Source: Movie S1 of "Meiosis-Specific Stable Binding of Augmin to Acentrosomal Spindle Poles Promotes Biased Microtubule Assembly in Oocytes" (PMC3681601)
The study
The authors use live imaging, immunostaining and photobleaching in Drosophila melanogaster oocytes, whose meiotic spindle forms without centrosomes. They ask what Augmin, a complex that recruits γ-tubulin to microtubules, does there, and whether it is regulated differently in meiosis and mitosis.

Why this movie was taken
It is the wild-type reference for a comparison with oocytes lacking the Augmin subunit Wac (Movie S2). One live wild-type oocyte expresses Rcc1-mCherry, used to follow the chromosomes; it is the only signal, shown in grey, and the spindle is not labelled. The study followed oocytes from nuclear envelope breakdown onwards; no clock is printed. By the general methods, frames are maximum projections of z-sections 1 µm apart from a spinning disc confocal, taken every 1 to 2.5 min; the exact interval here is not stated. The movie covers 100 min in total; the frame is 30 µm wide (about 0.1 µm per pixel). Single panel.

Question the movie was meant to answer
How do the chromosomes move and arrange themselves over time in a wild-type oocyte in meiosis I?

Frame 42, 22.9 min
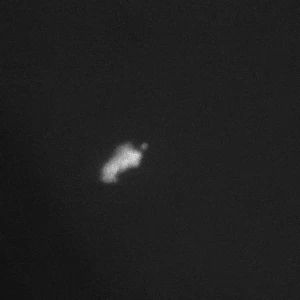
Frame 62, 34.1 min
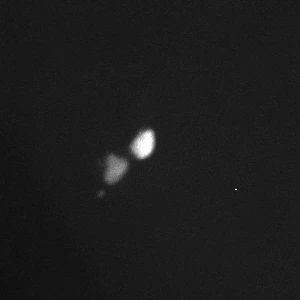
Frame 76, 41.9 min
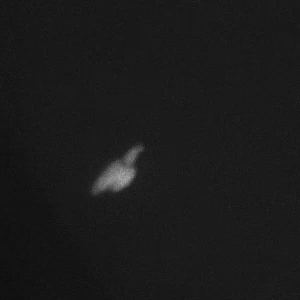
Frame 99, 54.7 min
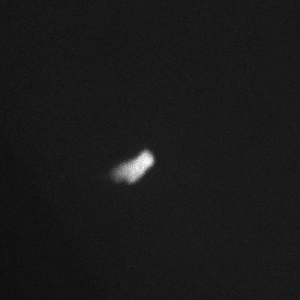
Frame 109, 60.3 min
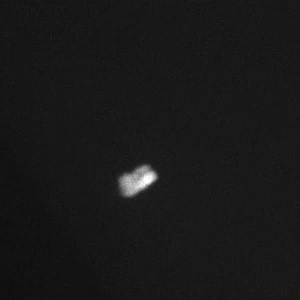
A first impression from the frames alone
Successive chromosome excursions get smaller, like a damped search for balance. Seen: the complex spans about 10.5 µm at 36.9 min, about 7 to 7.5 µm including dots at 48.0 min, about 5 µm near 70 min and 4.4 µm at 86.6 min. The last excursion, near 91 to 92 min, is a dot only about 1 µm out. The moving unit also shrinks, from whole bivalent-sized bodies to arms to a dot. Known: spindle pulls in prometaphase are opposed by chiasmata, and chromosomes without crossovers can leave and rejoin the main mass. Inference: congression here is not one gathering step but a declining series of excursions. Either poleward and antipoleward forces become progressively better matched, or the spindle shortens and stiffens. Tilt could hide some of the length.

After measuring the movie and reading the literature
Chromosomes spread, then gather: already plotted
In this one fly egg cell the chromosomes stretch apart along the spindle for about 20 to 30 minutes and then pull back into a compact group; swings that shrink one after another are not established, and the paper already plots what is very probably this same curve.

A fly oocyte builds its first meiotic spindle without centrosomes. Its chromosomes may spread along that spindle before settling at the middle. The first reader saw successive excursions shrink and proposed a damped search for balance.

First, what speaks for that. The last two of five peaks are the smallest, though five peaks prove little (rho −0.7, p = 0.12). From the largest peak onward an exponential with a time constant of 9–10 min fits length better than steps. The late tail still shrinks slightly, and less chromatin lies far from the centre as time passes.

What speaks against it is stronger for the excursions themselves. Peaks run 9.1, 8.9, 10.6, 8.3 and 5.35 µm at 26, 32, 36, 48 and 70 min. From 24 to 41 min, when most excursions occur, the spread does not decline and if anything rises. Over the whole series one exponential fits worse than a sigmoid or two steps, also with correlated errors. The moving unit does not pass from bodies to arms to a dot, because a dot already leads at the first excursion. So there is one spreading episode, one smaller re-spreading and a compact end state. Whether the gathering is stepwise or smooth I cannot decide, and I withdraw my earlier two-step claim.

The lengths were mostly read correctly, except 48 min (8.3 µm, not 7–7.5). Duplicate frames do not upset the clock: the printed times in Figure 1A agree by eye up to 56 min.

The pattern does not repeat in the one other movie, an Augmin mutant that spreads to 17 µm without declining. There is no second wild-type movie.

The source paper plots this measurement. My trace matches the red wild-type line of Figure 1B (r = 0.98 from points read by eye), so this oocyte is very probably in the figure. Three of six wild-type oocytes there spread and gather; by eye, neither of the other two shows declining peaks. The text reports movement within 8 µm for about 30 min, then congression. All five main figures were opened; Figures S1 and S2 were not supplied.

The nearest outside paper, PMC2615114, describes chromosomes leaving and rejoining, autosomes slipping apart in 9 of 53 ordinary oocytes, and final retraction.

Cause is untested: spindle and forces are not visible, and tilt cannot be measured. Tilt alone would need about 59°. The finding is ordinary congression already reported.

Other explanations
1) Damped search with progressively balanced forces (about 8–10%). For: the last two peaks are lower (rho −0.7, p = 0.12), an exponential fits the fall after the maximum, and far-out signal declines. Against: no decline during the 24–41 min excursions, third peak largest, worse fit to the whole series, 0 of 2 other spreading wild-type oocytes with declining peaks (by eye).
2) Out-of-plane tilt makes the fall (about 5%). For: the in-plane axis turns from about 50° to near 0°, summed intensity dips at 40–50 min, no z data. Against: 8.5 to 4.4 µm needs about 59° of tilt (arithmetic); 3 of 3 spreading wild-type oocytes end near 4 µm. Not testable directly.
3) Bleaching or threshold hides dim outliers (about 2%). For: background falls from 72 to 22. Against: a dot is still seen at f166; the relative threshold gives the same shape.
4) Spindle shortening as cause: not testable, spindle unlabelled. The source says arrest length increases congression and decreases spindle length, and that cause is hard to separate. It can coexist with the main explanation.

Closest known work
PMC3681601 (source, opened): very probably the same oocyte, same measure; differs only in not calling it damped.
PMC2615114 (Hughes 2009, opened in passages): nearest outside paper. Live oocytes; achiasmate X chromosomes leave and rejoin repeatedly, all then retract to one mass, and the spindle contracts afterwards; cycles of attachment until stable orientation are proposed. Chiasmate autosomes also slip apart in 11 of 16 FM7/X and 9 of 53 X/X oocytes. Same: excursions, then gathering. Differs: genotype mostly FM7/X, and no amplitude envelope in the passages read.
PMC6719438 (opened in passages): same Rcc1-mCherry marker; spindles shorter and wider in stage 14; bipolar attachment about 2 h after envelope breakdown.
PMC3154956 (opened in passages): a wild-type spindle and chromosomes stable for over an hour; autosomal slippage in 2 of 44 wild-type oocytes.
PMC4608789: opening of abstract only, not opened.
LEFT AS NEW: only the amplitude-envelope question, not established here.

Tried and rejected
Duplicate frames as a timing artefact: duplicates are real but the clock agrees with Fig 1A to 56 min. One exponential over the whole series: worse than sigmoid or two steps. My own claim of two discrete steps: withdrawn, because from the maximum onward an exponential fits length better. Shrinking moving unit as a sequence: rejected, dots appear at the start. Bleaching or threshold: shape survives a relative threshold. Damping in Movie S2: none. Two searches for the Sentin oocyte paper did not return it. Correction: wild-type autosomal slippage in PMC3154956 is 2 of 44, not 1.

